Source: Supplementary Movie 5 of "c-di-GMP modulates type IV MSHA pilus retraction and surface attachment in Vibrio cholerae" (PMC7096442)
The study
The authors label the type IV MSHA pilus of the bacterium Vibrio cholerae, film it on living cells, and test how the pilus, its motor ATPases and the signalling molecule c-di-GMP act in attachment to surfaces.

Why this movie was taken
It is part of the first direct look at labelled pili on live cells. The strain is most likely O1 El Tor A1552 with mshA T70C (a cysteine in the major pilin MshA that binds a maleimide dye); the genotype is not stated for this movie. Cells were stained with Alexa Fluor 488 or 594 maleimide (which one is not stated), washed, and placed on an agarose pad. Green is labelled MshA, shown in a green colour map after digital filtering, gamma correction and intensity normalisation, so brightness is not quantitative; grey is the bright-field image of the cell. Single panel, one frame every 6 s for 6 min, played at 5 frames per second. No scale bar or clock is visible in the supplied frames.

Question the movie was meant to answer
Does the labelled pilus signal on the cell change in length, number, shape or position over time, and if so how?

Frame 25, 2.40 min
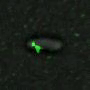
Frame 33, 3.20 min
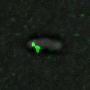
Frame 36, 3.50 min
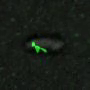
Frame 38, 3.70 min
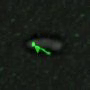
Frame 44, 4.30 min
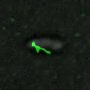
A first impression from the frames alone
A labelled MSHA pilus appears abruptly and lengthens in steps after more than three quiet minutes. Seen: there is no filament at 3.40 min. At 3.50 min a filament about a fifth of the cell length runs from the flank patch. It is nearly unchanged at 3.60 min and about half as long again at 3.70 min. Established: MshE adds MshA at the pilus base, and the dye also labels the membrane pool, so a newly assembled pilus can be bright. Inference: this is probably a burst of assembly with a pause, from a system that otherwise looks idle. The long wait followed by a fast event suggests a rare switch in the motor or machine rather than continuous slow growth. Swinging into focus or release from the patch remains possible.

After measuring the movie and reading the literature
Bacterial attachment filament appears suddenly, lengthens in two jumps
In one cell, in a movie the authors themselves show as filament growth, a labelled attachment filament appears after 3.4 quiet minutes and reaches full visible length in two jumps with one unchanged 6-second interval between them, but a single filtered 2-D view cannot tell stop-and-go growth from an existing filament moving into focus.

The tests that would settle this, z-stacks, raw intensities, faster imaging and many events, cannot be run on this file. The finding is one event in one cell.

V. cholerae builds MSHA pili by polymerising MshA at the cell envelope. The first reader saw a labelled pilus appear after more than three quiet minutes and lengthen in steps, and inferred a burst of assembly with a pause, hinting at a rare motor switch.

The description holds. Along the filament's path the signal edge sits near 4 px until frame 35, reads 10.1, 10.1 and 14.4 px in frames 36-38, and stays at 13.9-15.3 px to the end. Luma alone agrees. There is no visible precursor. Frame 37 is not a plain copy of frame 36, though its colour barely updates. With a borrowed scale the jumps are about 0.5 and 0.4 um.

Growth remains the best account, at about 60%. The filament keeps its direction at both stages and then stays put for over two minutes. Several measurements count against certainty. In Movie 2 a pilus present throughout loses and regains length between consecutive frames, and its signal rises with apparent length (r = 0.88) without growth; between frames 56 and 57 it lengthens from 14.2 to 18.8 px at nearly constant density. So brightness does not show new material here. In Movie 4 a rod dims for two frames, returns and stays, so persistence is not proof either. The flank patch falls by about 3%, and a bright-field disturbance coincides with first appearance. Movement into focus is about 30%.

The pause is one unchanged interval. Uniform growth of projected length does not fit it; out-of-plane growth, later straightening or a repeated fluorescence frame would. The rare switch is unsupported: one censored wait in a clip selected for containing an extension, and 0 of 3 other movies shows a clear new filament.

The source paper already presents this movie as direct observation of extension. I found no passage on steps, pauses or extension speed. Figs 1, 2 and 8 were opened; Supplementary Fig. 1e, which shows this event, was unavailable. Hughes et al. imaged MSHA extension in the same strain background from pre-labelled pilin and separated PilT-assisted initiation from MshE-driven elongation. Paused extension is recognised in P. aeruginosa. What remains new is a possible mid-extension halt in one MSHA pilus, at about 25%. Low interest until repeated.

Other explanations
1. An existing out-of-focus or upright pilus moves into the focal plane, possibly in two stages (about 30%). For: in Movie 2 one pilus, present throughout, repeatedly loses and regains length between consecutive frames (7.0 to 14.8 px in frames 49-50, 11.4 to 18.3 in 52-53; integrated signal 1266 to 4286 in 89-90; a check, montage). The threshold pass counted 5 upward steps of at least 4 px in 101 frames, mixing bending, defocus and segmentation. Movie 4 frames 27-29 show a rod return and stay. Bright-field disturbance at frame 36. Against: here the angle stays within about 24-32 degrees at all stages and the filament is never seen to leave the plane again. In Movie 2 most, but not all, changes come with large turns or dimming: frames 56-57 turn only 12 degrees without dimming.

2. Release or unrolling of filament from the flank bundle (about 7%). For: it starts at the patch, which falls about 3%. Against: that fall is about 160 summed grey units against about 3,600 gained in the filament box (from a check means times box areas); display scaling and saturation weaken this.

3. Genuine growth with a false pause from a repeated fluorescence frame or codec skipping (about 3%). For: chroma nearly unchanged. Against: luma in the filament changes.

4. Drift, splice or debris: cell shift below 0.4 px, filament continuous with the patch. Very unlikely.

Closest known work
PMC7096442 (opened): source paper; the same event shown as extension; no step, pause or wait analysis found.

Nearest other: PMC9815625 (opened in passages), Hughes 2022. Images MSHA T70C extension in the A1552 background from pre-labelled pilin after mshE induction, at 3 s intervals, and divides final length by event duration to get speed; proposes that PilT helps initiation and MshE drives processive extension. Same: new bright pili from a labelled pool; initiation separate from elongation. Differs: mshE induced, delta-pilU; averaged speed would hide a pause; no pause passage found.

PMC8282333 (opened in passages): MSHA growth by re-labelling at 40-50 min, including new segments on old pili. Same: MSHA can resume growth. Differs: no seconds-scale dynamics.

PMC12533971 (opened in passages): P. aeruginosa; Methods say interrupted or paused extension events were not quantified, so pausing is recognised there. Differs: species and pilus.

PMC13249403 (opened in passages): V. cholerae competence pili; extension rate, dwell before retraction, event frequency set by minor pilins. Differs: other pilus, no mid-extension pause found.

Left as new: only a possible mid-extension halt of one MSHA pilus, 1 event.

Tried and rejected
Codec or repeated frame as the whole story: luma shows the same steps, but a false pause is not fully excluded. Lateral drift: below 0.4 px. Slow precursor: path signal falls before frame 36. Brightness per length as a test of new material: dropped, because Movie 2 shows the same behaviour without growth. Patch depletion: about 3%, too small in displayed values to supply the filament. Speck below the cell vanishing at the event: its box fades 35, 34, 34, 30, 32, 29, too noisy to interpret. Automated search for lasting gains: main movie 1, Movie 2 8, Movie 3 0, Movie 4 4 in the hits listed. All 4 Movie 4 gains were inspected: moving or returning signal. Of Movie 2's 8, those at frames 45, 58 and 91 on the upper pilus were inspected frame by frame; the other 5 only on the coarse sheet. Movie 1 not opened: a cryo-ET reconstruction.

